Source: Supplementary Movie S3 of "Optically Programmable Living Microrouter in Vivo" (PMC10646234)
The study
The authors use scanning optical tweezers (1064 nm laser) to hold and spin red blood cells (RBCs) inside a blood vessel in the tail of anaesthetised adult zebrafish. Five RBCs are arranged in a pentagon, and the direction and speed of each can be set separately. The authors test how the flow around the spinning cells affects small objects nearby.

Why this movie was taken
It is part of the basic tests of the five-cell arrangement. It is transmitted-light microscopy with no fluorescent marker. In the labelled opening frame, numbers 1-5 mark the RBCs, navy dots the fixed trap positions, red dashed circles with arrows the laser scanning and rotation direction, and Ports 1-5 the gaps between cells. "Target" is a cell nucleus extracted from an RBC (radius about 1 µm). The operator can reverse single RBCs. The movie seems to join several clips; the last frame is unlabelled and marked "Speed: X3". No clock or scale bar is visible in the first and last frames.

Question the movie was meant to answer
Does changing the rotation direction of individual RBCs affect the position of nearby targets, and if so, how?

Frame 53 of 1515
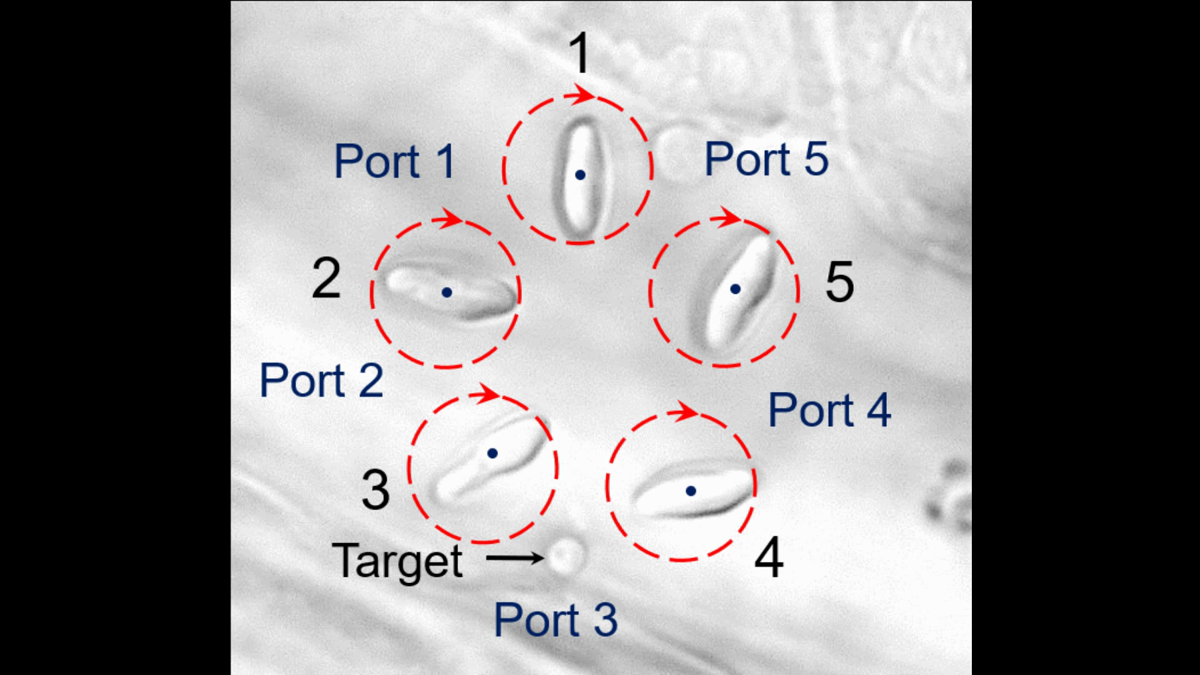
Five red blood cells are being used as tiny rotors in the plasma of a living zebrafish tail vessel, with oblique tissue structures, probably the vessel wall and its surroundings, flanking them. Fish red cells are nucleated, flattened ellipsoids that normally travel passively with the blood. Here, scanned laser traps hold them in a pentagon, and their slender profiles indicate that they stand edge-on. An elongated cell can follow a rotating trap and drag plasma around with it. At this scale viscosity dominates inertia, so flow should follow the cells' motion almost immediately and fade soon after they stop.

The experiment asks whether reversing individual cells redirects that flow enough to move a free nucleus. All five cells are assigned clockwise rotation, so the facing sides of neighbours should move in opposite directions, shearing the plasma in each port with little net pumping. Reversing one cell of a pair should align those sides and drive a stream through their gap.

The target nucleus now sits at the outer mouth of Port 3, between cells 3 and 4. The cells point in different directions, but one frame cannot show whether they are turning. Another round body, of uncertain identity, lies near Port 5.

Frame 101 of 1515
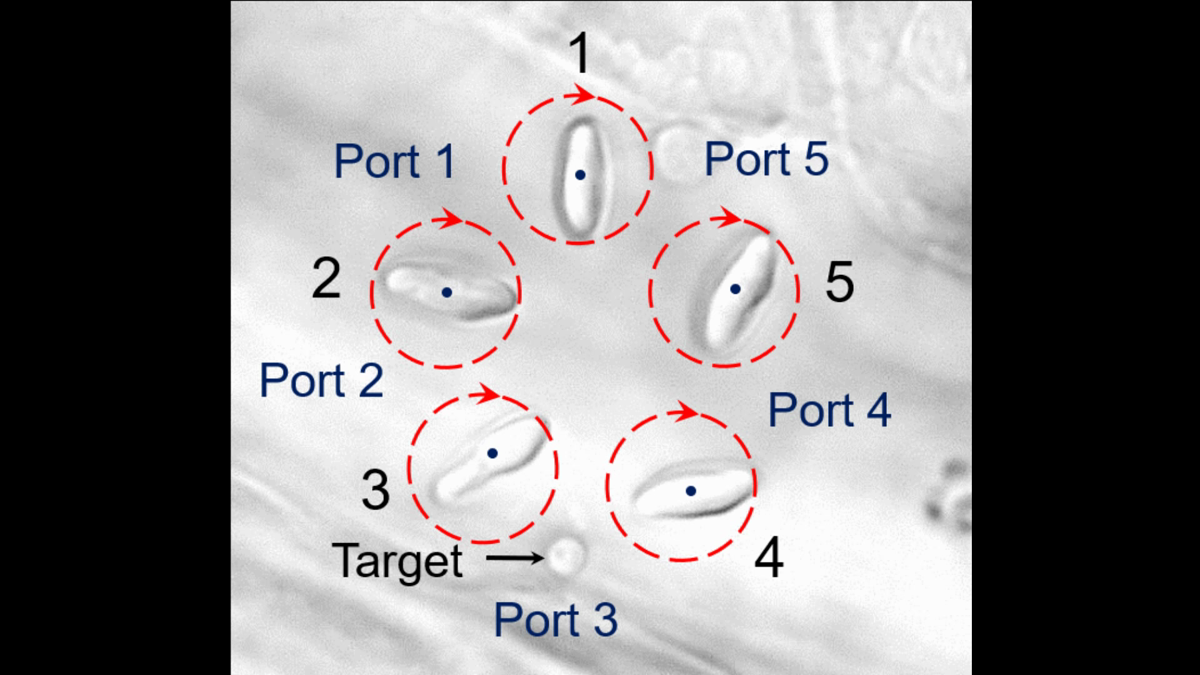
Neither the red cells nor the target nucleus moved over this interval: all five cells keep exactly the same tilt, and the nucleus still sits at the outer mouth of Port 3. This is probably a held opening image rather than a resting system. A free body about 1 µm in radius should jitter visibly from Brownian motion within a second or so in plasma, and trapped cells usually wobble slightly, yet even fine detail in the cells and surrounding tissue is unchanged.

The stillness therefore does not show that the traps have stopped the cells, that the plasma is quiet, or that clockwise rotation of all five leaves the nucleus in place. The arrows give the assigned rotation, not motion seen so far. What the interval does provide is the starting arrangement, with the nucleus just outside the gap between cells 3 and 4, against which any later displacement can be judged.

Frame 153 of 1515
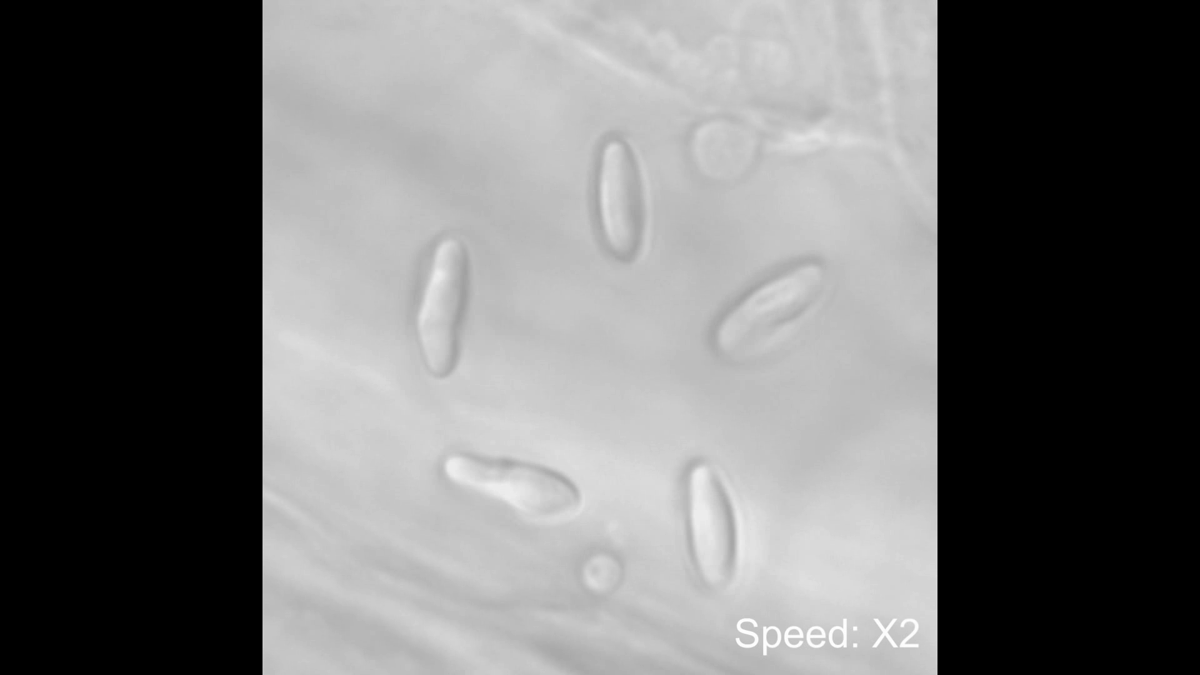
The traps are now turning the red cells. The clip opens in the same arrangement as the labelled still, and within a few movie frames cells 2 and 4 swing by about 80°, from lying nearly crosswise to nearly upright. Cell 3 comes to tilt the other way, while cells 1 and 5 differ less. Each cell is therefore turned independently within the same pentagon, and the cells need not keep step. The swings fit the assigned clockwise rotation, but the two ends of a cell look much alike, so a single step cannot exclude the opposite sense.

The trial is introduced as dynamic input through Port 3, meaning the nucleus is to be carried inward. With all cells clockwise, the facing side of cell 4 drives plasma inward while that of cell 3 drives it outward. Reversing cell 3 should make both sides push inward, so that is the change to watch for.

The nucleus has not moved measurably from its starting place outside the gap, so there is no transport yet.

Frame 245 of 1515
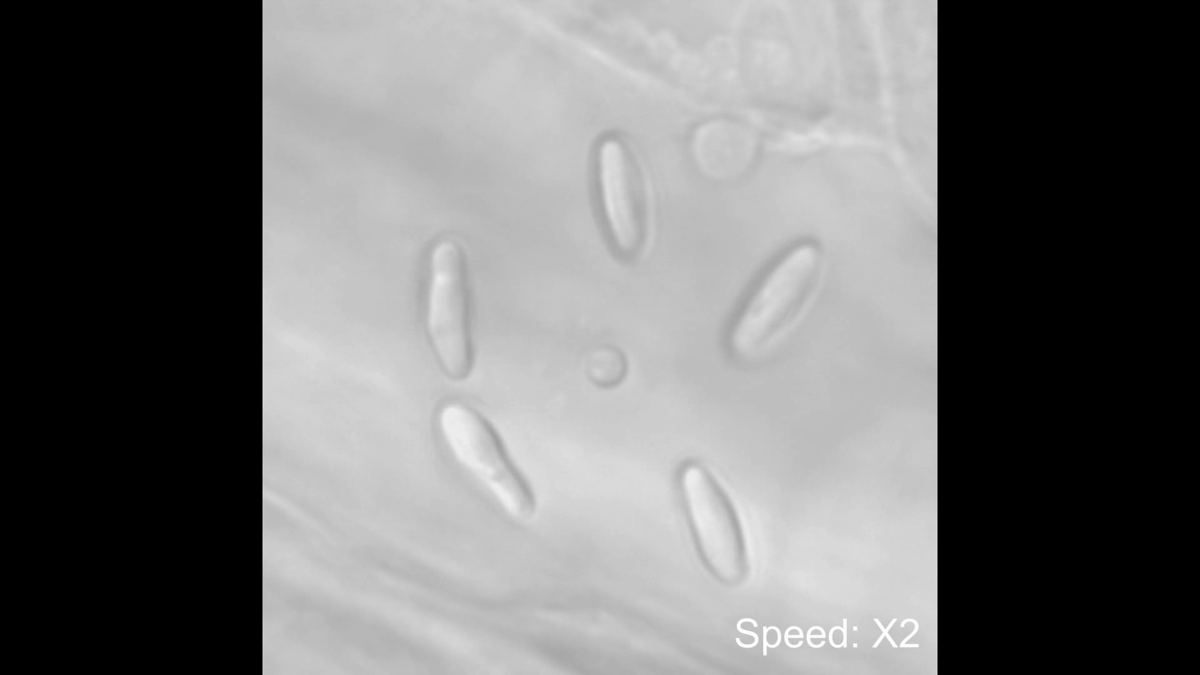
Cell 3 has reversed, and the nucleus has been drawn in through Port 3. All five red cells first turn clockwise at a shared average rate, about one turn per 13 movie frames, each pivoting a little off its own centre. The nucleus stays at the outer mouth, as expected if the facing sides of cells 3 and 4 shear the plasma without pumping it. Near frame 178 cell 3 switches to anticlockwise while the other four stay clockwise, so both facing sides should now drag plasma inward.

The nucleus does not leave at once. About two turns later it passes between the two cells and, within about two more turns, reaches the middle of the pentagon, some five of its own diameters, or 10 µm, from its start. Viscous flow should follow a reversal almost immediately, so the wait suggests a trap held the nucleus and then released it. General drift is unlikely, because the waiting period showed little net movement; direct pull from a trap is not excluded.

The nucleus then stops abruptly at the centre although cell 3 is still anticlockwise. The inward stream probably weakens away from the gap, and a trap may also have caught the nucleus. It looks fainter as it stops, perhaps from a small depth change.

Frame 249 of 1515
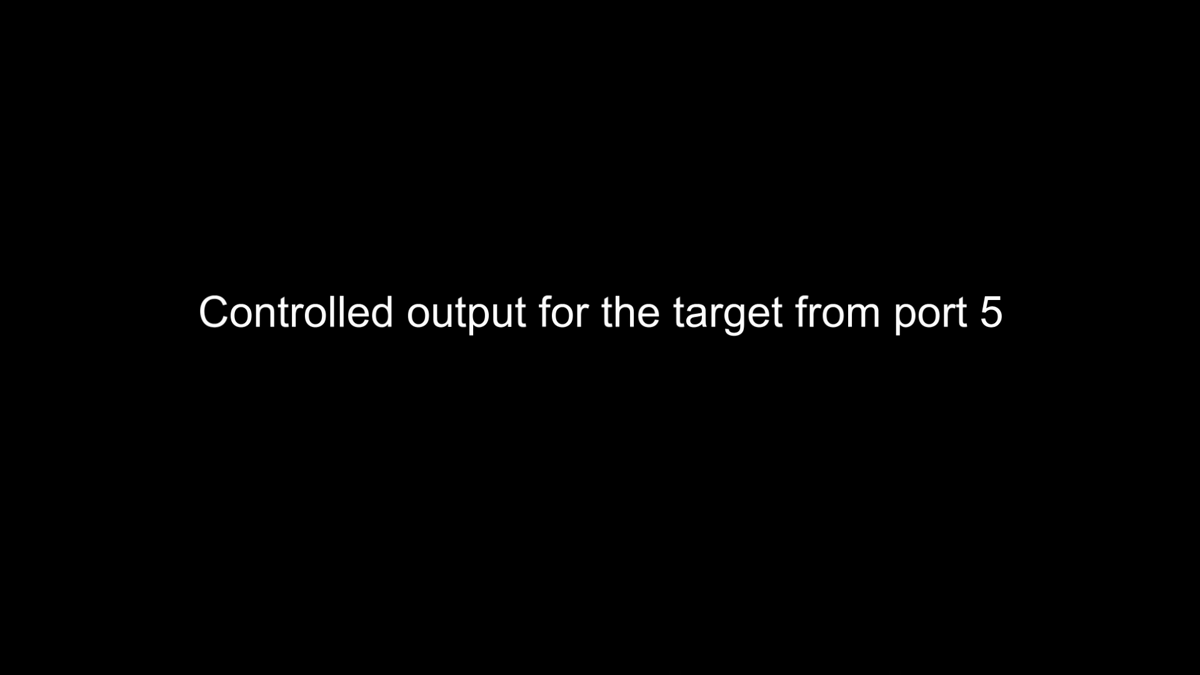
The red cells keep turning, cell 3 still anticlockwise against the other four, while the nucleus stays at the centre of the pentagon. Its halt there therefore depends neither on stopping the rotors nor on switching cell 3 back. Most of the cells swing through tens of degrees, while the nucleus shifts by only about a tenth of its diameter before the footage cuts to a title. Weak flow at the centre, far from every cell, would explain this, but the interval is very short and a trap could also hold the nucleus.

The next trial is announced as output through Port 5, between cells 5 and 1. With all cells clockwise, the facing side of cell 5 drives plasma outward and that of cell 1 inward, so reversing cell 1 should open an outward stream. No exit has been seen yet. The larger round body outside that port has not moved; it may be stuck to the wall or beyond the strong flow.

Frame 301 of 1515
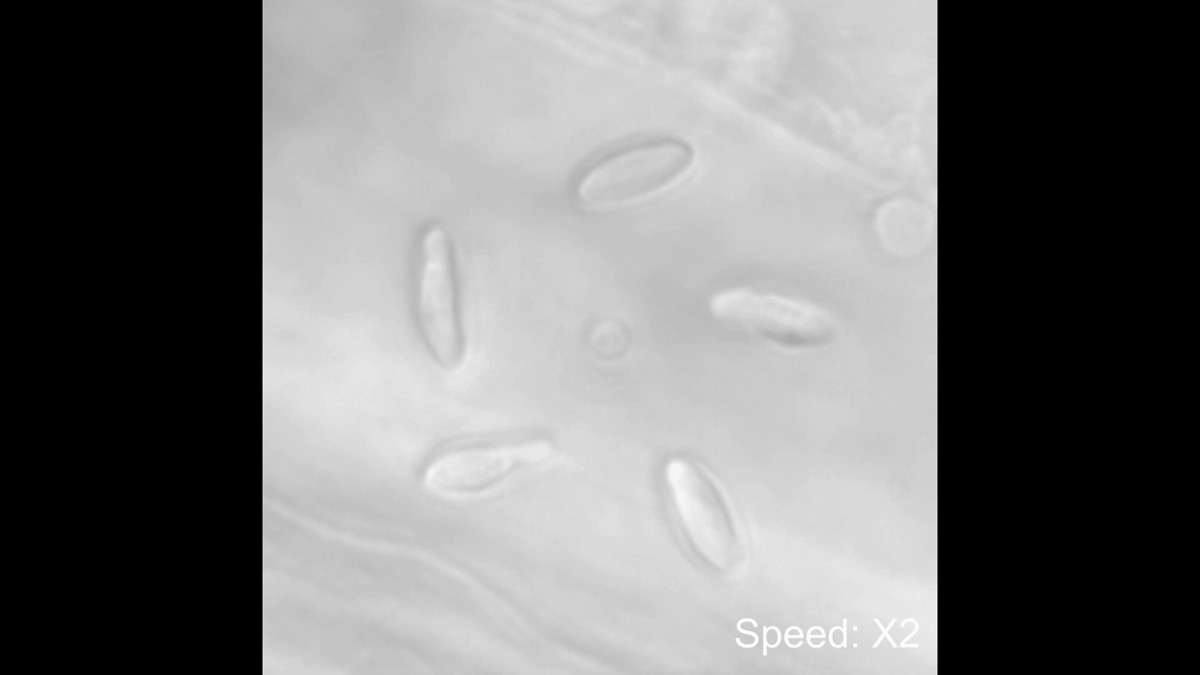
The five red cells still surround the nucleus, which lies close to the middle of the pentagon, with no visible output through Port 5 yet. It sits well over one of its own diameters from every cell, in much the same place relative to them as where the input trial left it, so it is probably the same body. The wall and the larger round body beside it, however, seem displaced by roughly 10 µm relative to the pentagon. Rotors and nucleus were therefore probably moved together along the vessel while the title was shown. Flow that merely cancels at the centre would hardly carry the nucleus so faithfully, which makes a trap holding it more likely.

The red cells hold varied orientations, but this single view of the new clip shows neither rotation nor a reversal of cell 1. Their profiles also differ: cell 1 looks like a smooth ellipse, while cell 3 is swollen at one end and narrow at the other. That probably reflects out-of-plane tilt or trap-induced bending of a soft cell, and such uneven rotors might not stir the plasma equally. The test is whether the nucleus now leaves specifically between cells 5 and 1.

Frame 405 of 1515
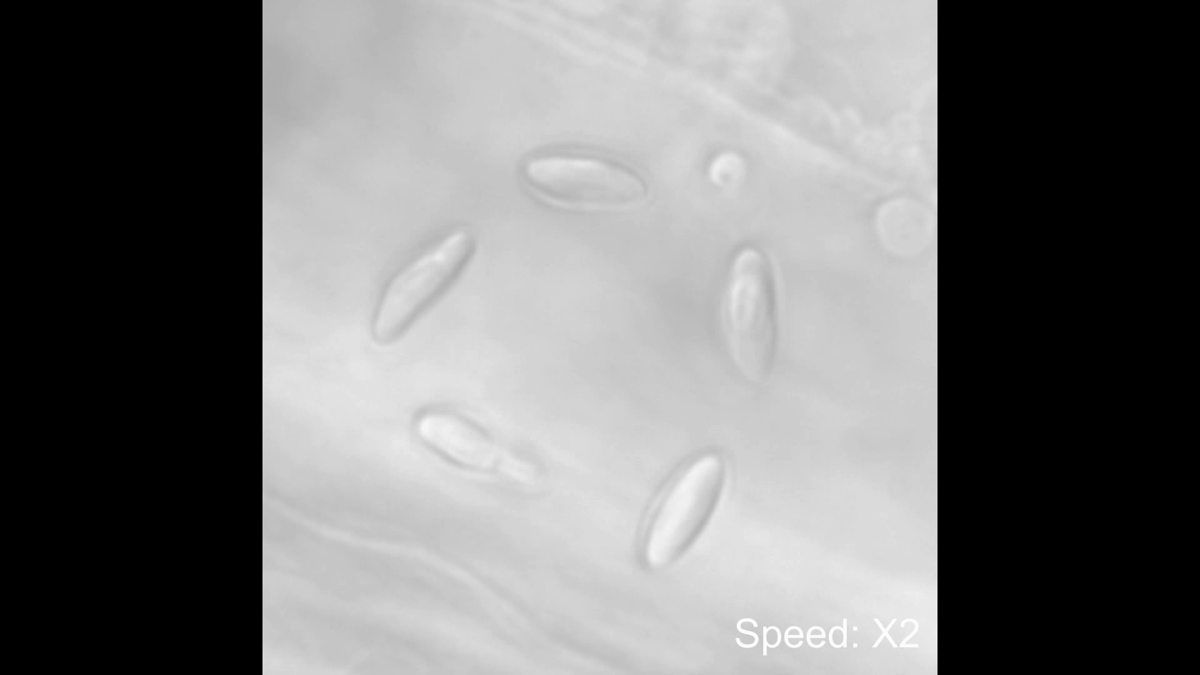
Cell 1 has reversed, and the nucleus has gone out through Port 5, completing the announced output. All five red cells turn clockwise at first while the nucleus barely moves. Cell 1 then becomes anticlockwise near frame 328 and stays so, while the other four keep clockwise, so both facing sides of Port 5 should drag plasma outward. About two turns later the nucleus begins to drift toward the port. It speeds up near the gap and passes between cells 5 and 1, its outline meeting the end of cell 1 in this view without sticking. It ends beyond the gap, again about five of its diameters, or 10 µm, from its start.

The wait after the reversal suggests a weak flow at the centre or a trap that held the nucleus before release, and a direct trap pull remains possible. The nucleus stops outside while cell 1 is still reversed, so the stream fades beyond the gap or a trap catches it there. It also looks brighter once in the gap, probably because the flow or a trap shifted its depth. Cell 5 briefly turns its broad face to view, showing that these flattened cells can tilt out of plane. The larger round body nearby stays fixed, so the displacement is not general vessel drift.

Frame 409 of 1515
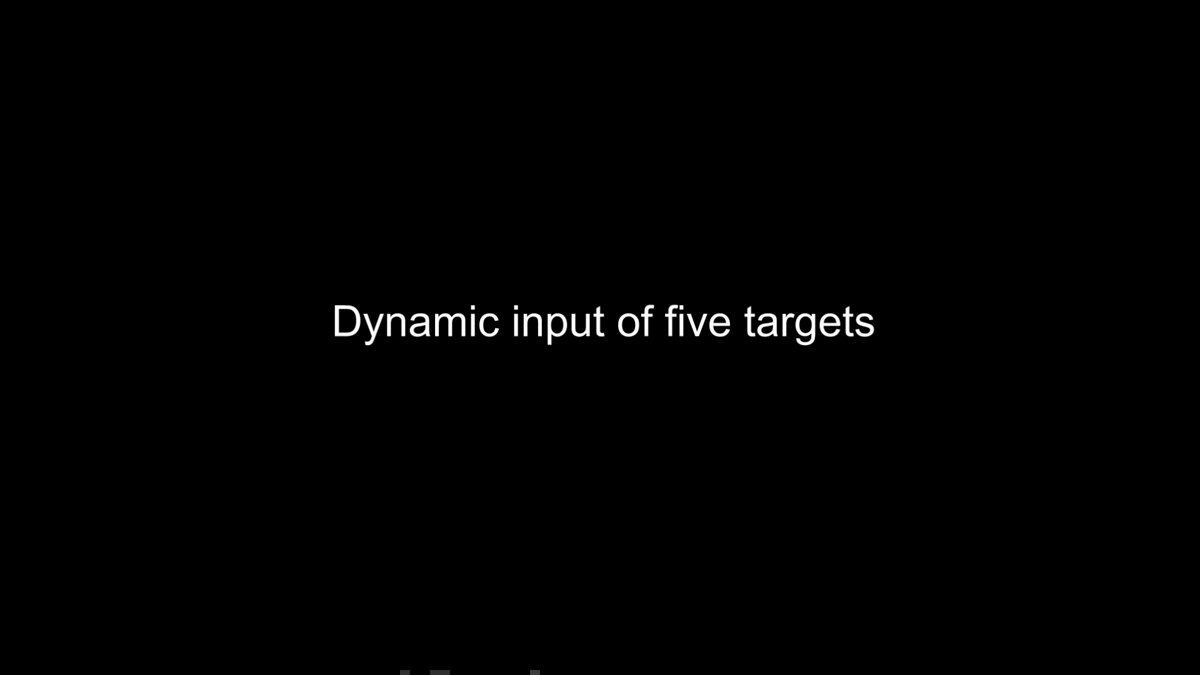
The red cells and nucleus are out of view here because a title replaces the vessel, so nothing new can be said about their motion. The last view left the nucleus just beyond Port 5, with no sign of its later fate.

The next trial, input of five targets, asks more of the same rotors. Plasma is practically incompressible, so inflow through one gap must be balanced by outflow elsewhere, including above or below the cells. If all five cells start clockwise, reversing one should open an inward stream on one side of that cell and an outward stream on its other side. The five gaps therefore cannot easily all draw inward at once, and the targets will probably enter one after another as different cells are reversed. The test is whether targets already inside stay near the centre while later ones are drawn in, or escape with the return flow.

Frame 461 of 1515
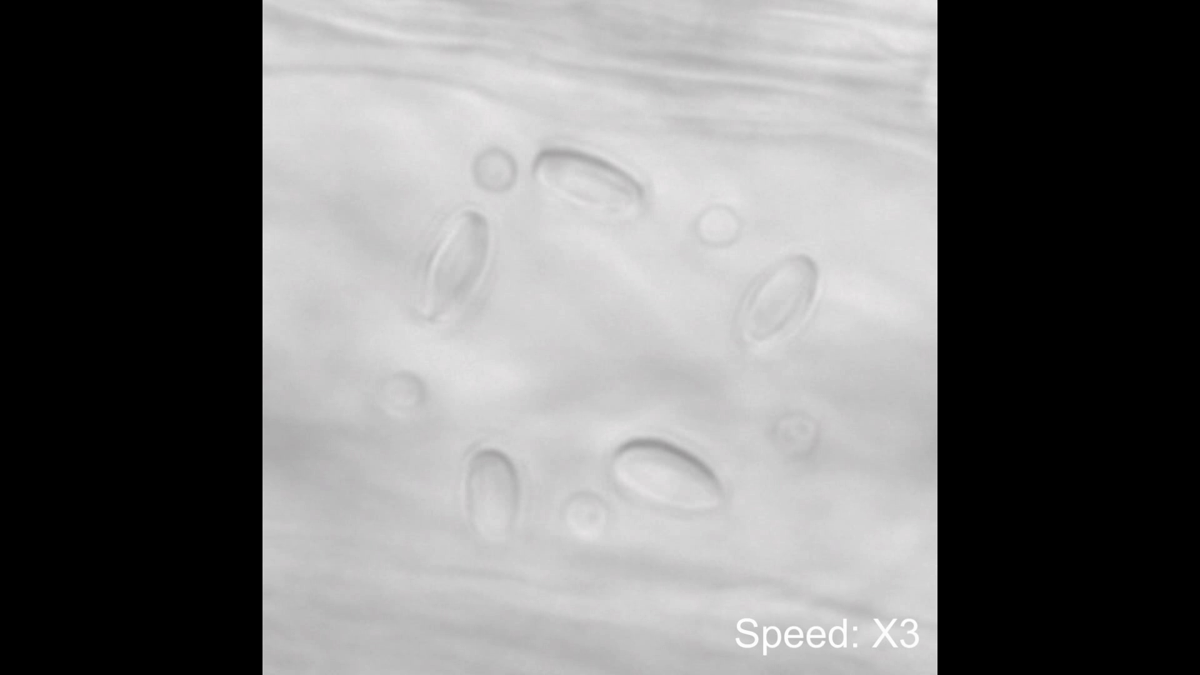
The five red cells again stand in a pentagon, now with one round target in or just outside each of the five gaps and none at the centre. The targets are probably more nuclei extracted from red cells. One per gap is too orderly for chance, so the operator probably placed them with the traps. Whether any are still held cannot be told from a single view.

This is the starting state for the input trial, and the red cells show neither spin nor reversal yet. The targets lie at different distances from their neighbouring cells, one almost touching the end of a red cell, and some are sharp while others are faint, which suggests different depths. Because flow weakens away from a rotor, equal reversals might therefore move them at different speeds. The empty centre makes the test clear: any target arriving there must have crossed a gap, and the four others serve as controls against general drift.

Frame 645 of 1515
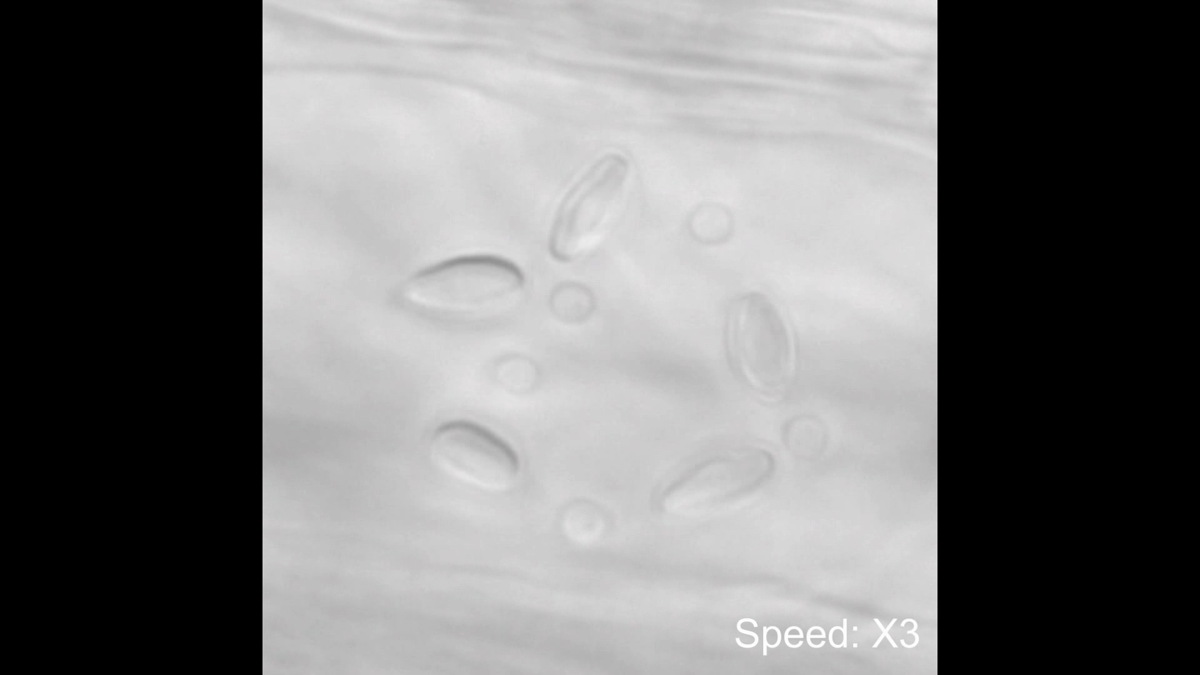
The red cells are filling the pentagon one target at a time, each entry following the reversal of one cell. With the cells numbered as in the labelled layout, all start clockwise. Cell 1 then runs anticlockwise (about frames 484-568), and the target at Port 1 enters during that time, travels about 3.5 of its own diameters (roughly 7 µm) and stops about one diameter short of the centre. Cell 1 returns to clockwise, cell 2 turns anticlockwise from about frame 583, and some five turns later the target at Port 2 begins to cross its gap. Each reversal aligns the two facing sides of the gap so that both push inward.

The first target stops while cell 1 is still reversed, and the second waits long after cell 2 has switched. Flow alone should act almost at once, so traps probably hold targets and release them one by one.

By conservation, reversing cell 1 should also open an outward stream through Port 5, and reversing cell 2 one through Port 1. Yet the target waiting at Port 5 and the one already inside opposite Port 1 shift by only about a tenth of a diameter. Either these return streams are weak or traps hold the targets against them, which weakens their value as drift controls.

